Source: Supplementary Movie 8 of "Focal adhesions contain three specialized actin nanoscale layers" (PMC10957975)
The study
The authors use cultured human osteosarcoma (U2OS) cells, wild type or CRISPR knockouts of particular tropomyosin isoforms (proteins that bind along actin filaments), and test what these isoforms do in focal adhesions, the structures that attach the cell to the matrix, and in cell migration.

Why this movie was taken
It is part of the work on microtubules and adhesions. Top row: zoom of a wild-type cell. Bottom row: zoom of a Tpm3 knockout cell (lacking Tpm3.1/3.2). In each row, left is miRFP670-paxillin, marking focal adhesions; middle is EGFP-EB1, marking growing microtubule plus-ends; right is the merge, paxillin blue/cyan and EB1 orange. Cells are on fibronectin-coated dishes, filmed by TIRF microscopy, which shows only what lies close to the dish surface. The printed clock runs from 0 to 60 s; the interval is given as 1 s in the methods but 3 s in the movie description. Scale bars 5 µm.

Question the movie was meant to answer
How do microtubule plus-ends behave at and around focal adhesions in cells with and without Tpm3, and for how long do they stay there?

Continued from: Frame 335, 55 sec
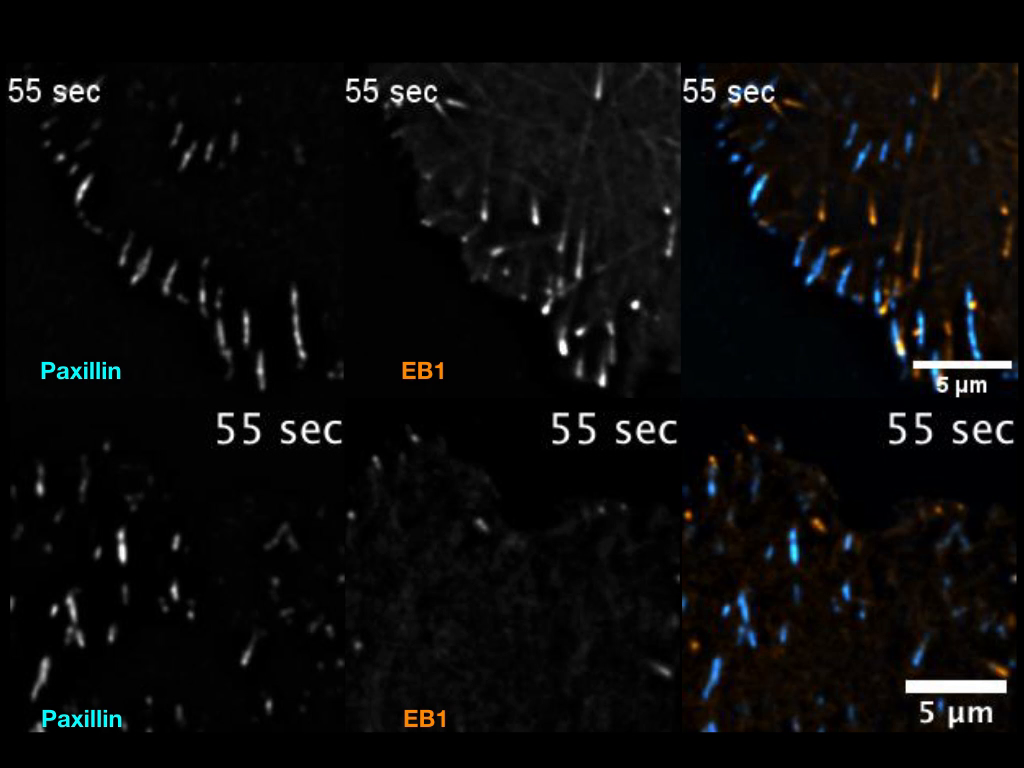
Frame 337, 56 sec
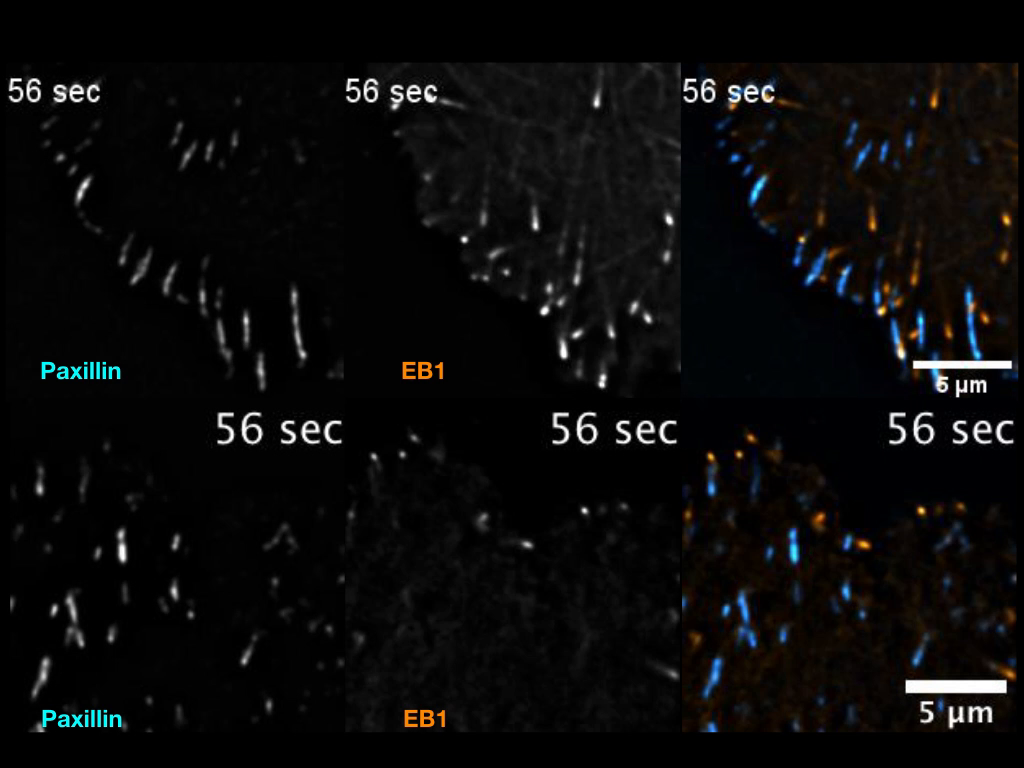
Tips remain engaged at adhesions in both cells, with one wild-type site now showing more than one microtubule. EB1 stays fixed at the outer end of a lower-edge wild-type adhesion while interior comets advance about 0.4 µm, and the signal beyond its neighbour resolves into two adjoining spots. At the inner end of the long edge adhesion, the single bright signal becomes two, one still on the paxillin and one about 0.9 µm away beside it. The return at 55 s therefore more likely involved arriving tips than one microtubule resuming growth. EB1 also brightens at the inner end of another edge adhesion, probably a new arrival.

In the knockout, EB1 persists and rebrightens at the outer end of the near-margin adhesion, shifting no more than about 0.2 µm outward, so this contact now lasts at least 4 s. New spots appear at the margin, one beside a small adhesion, while others deeper in fade. Paxillin is unchanged in both cells.

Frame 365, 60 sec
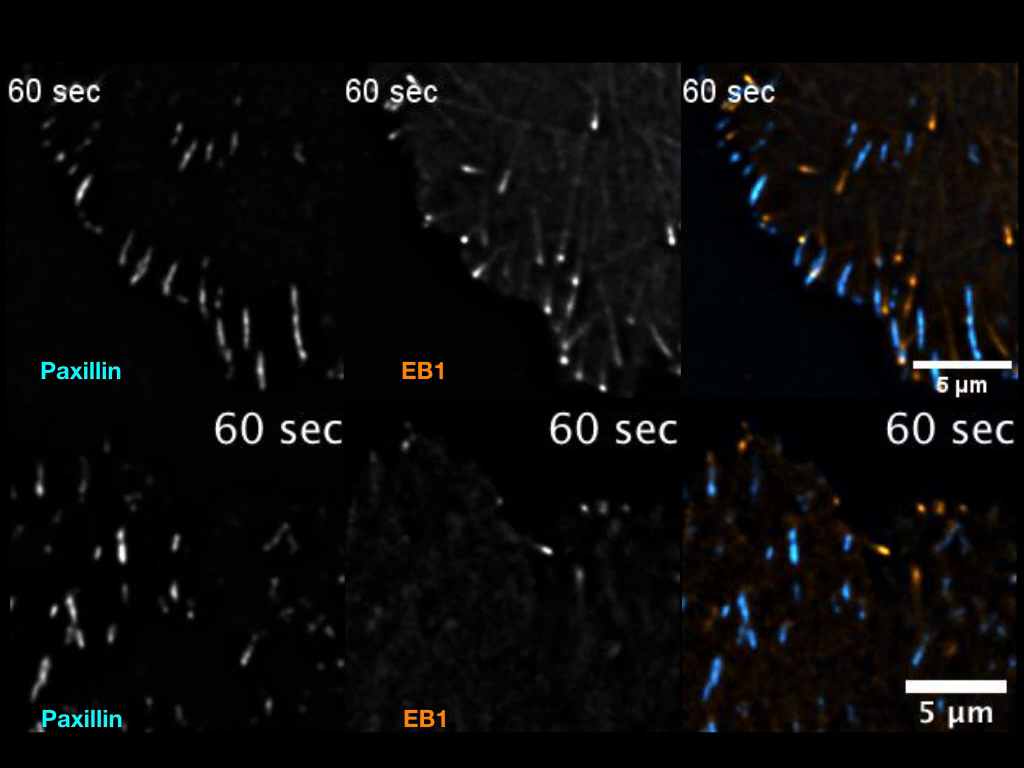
The last seconds show holding and release in both cells rather than a clean difference in travel. In the wild-type cell, one EB1 tip stays almost fixed at the outer end of an edge adhesion throughout, and another creeps about 0.5 µm before settling at a lower one, while an interior comet advances about 1.1 µm. A further tip brightens on another edge adhesion. At the inner end of the long edge adhesion, however, the tip alongside grows about 2 µm outward, then dims to a lattice trace, so the arrival I noted at 56 s became passage. Near the inner adhesion group, two new comets appear at about 58 s, already 1.5 µm apart, and grow in different directions; they are separate microtubules beginning to grow or entering the TIRF layer.

In the knockout, EB1 at the near-margin adhesion's outer end dims gradually and is nearly gone by 60 s, about 7 s after arriving, while a comet beside a small adhesion grows about 1 µm along the margin. Several tips linger at the boundary. Paxillin remains stable in both cells; with one cell each, a difference in dwell still needs counting over many adhesions.

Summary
Focal adhesions anchor these cells to fibronectin while microtubules repeatedly grow toward them; EB1 marks tips that are adding tubulin. In the wild-type cell, comets fan toward the edge at about 0.4–0.5 µm per clock second and many slow at adhesion ends. EB1 occupied the outer end of the long edge adhesion almost continuously from 0 to about 17 s, the outer ends of two other edge adhesions for over 20 s (from about 13–15 s to 37–41 s), and another from 48 s to the end. These residences ended by outward creep or loss of EB1, and new tips replaced some, so holding looks like reversible slowing, perhaps through the KANK/CLASP-type complexes that other work places at adhesion rims (PMC4995097). In the knockout, tips ran off two adhesions by 5 s, and two in succession passed along one large adhesion from 15 to 34 s, with only brief slowing. Yet EB1 also stayed at one small adhesion from about 6 to 17 s, beside a second, faint one for most of 15–46 s, and at a near-margin adhesion at 41–49 and 52–59 s. Paxillin lost only about a fifth, as bleaching would produce, although a few small knockout adhesions lost somewhat more. Tips therefore turned over while adhesions persisted.

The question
Partly answered. Tips visit and stay at adhesions in both cells. In a rough count of tips within 0.2 µm of paxillin, visits averaged 5.8 s in the wild-type cell and 4.0 s in the knockout, and about 27% against 10% lasted 8 s or more; EB1 was about twofold enriched there in the wild type and less so in the knockout. That direction fits shorter or less selective residence without Tpm3, but the difference weakens or disappears with looser definitions of contact or stricter detection. It cannot be established here: there is one cell region per genotype, knockout comets are fewer, dimmer and lose brightness after 46 s, and EB1 loss can mean growth arrest or exit from the TIRF layer. The interval also matters. Moving wild-type comets would grow at about 27 µm/min if frames are 1 s apart but 9 µm/min if 3 s; tips in U2OS cells average about 13 µm/min in other work (PMC3404095), so true dwell times may be longer than the clock suggests.

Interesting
First, successive tips repeat routes: two follow one path past the knockout's large adhesion (15–34 s), and one of them may go on to a third adhesion by 40 s. Wild-type tips likewise cluster at shared sites. Existing microtubules or actin bundles may guide them. I am fairly sure of the repetition, unsure of the guide; imaging tubulin, actin and EB1 together would test it.

Second, slowing is concentrated at adhesions only in the wild-type cell. Away from paxillin about half of wild-type tip movements exceed 0.25 µm per second, against a fifth beside it; knockout tips are slow in both places, and several pause at the margin with no paxillin nearby. Tpm3 might make adhesions preferred stopping places rather than make stopping possible. This is one cell each, weak knockout signal adds false slow spots, and wild-type adhesions lie at the edge, where any tip may slow; imaging KANK1 and CLASP in both genotypes, with many cells, would separate these.

Third, repeated visits produced no clear adhesion loss within the 60 s clock. In other cells, forcing KANK1 linkage raised microtubule signal at adhesions for about 60 s, and disassembly followed the later withdrawal (PMC11217342), so this movie may be too short. I am confident about the stability, not its meaning; longer imaging should relate each adhesion's visit count and dwell to its later lifetime, with nocodazole washout as a test.

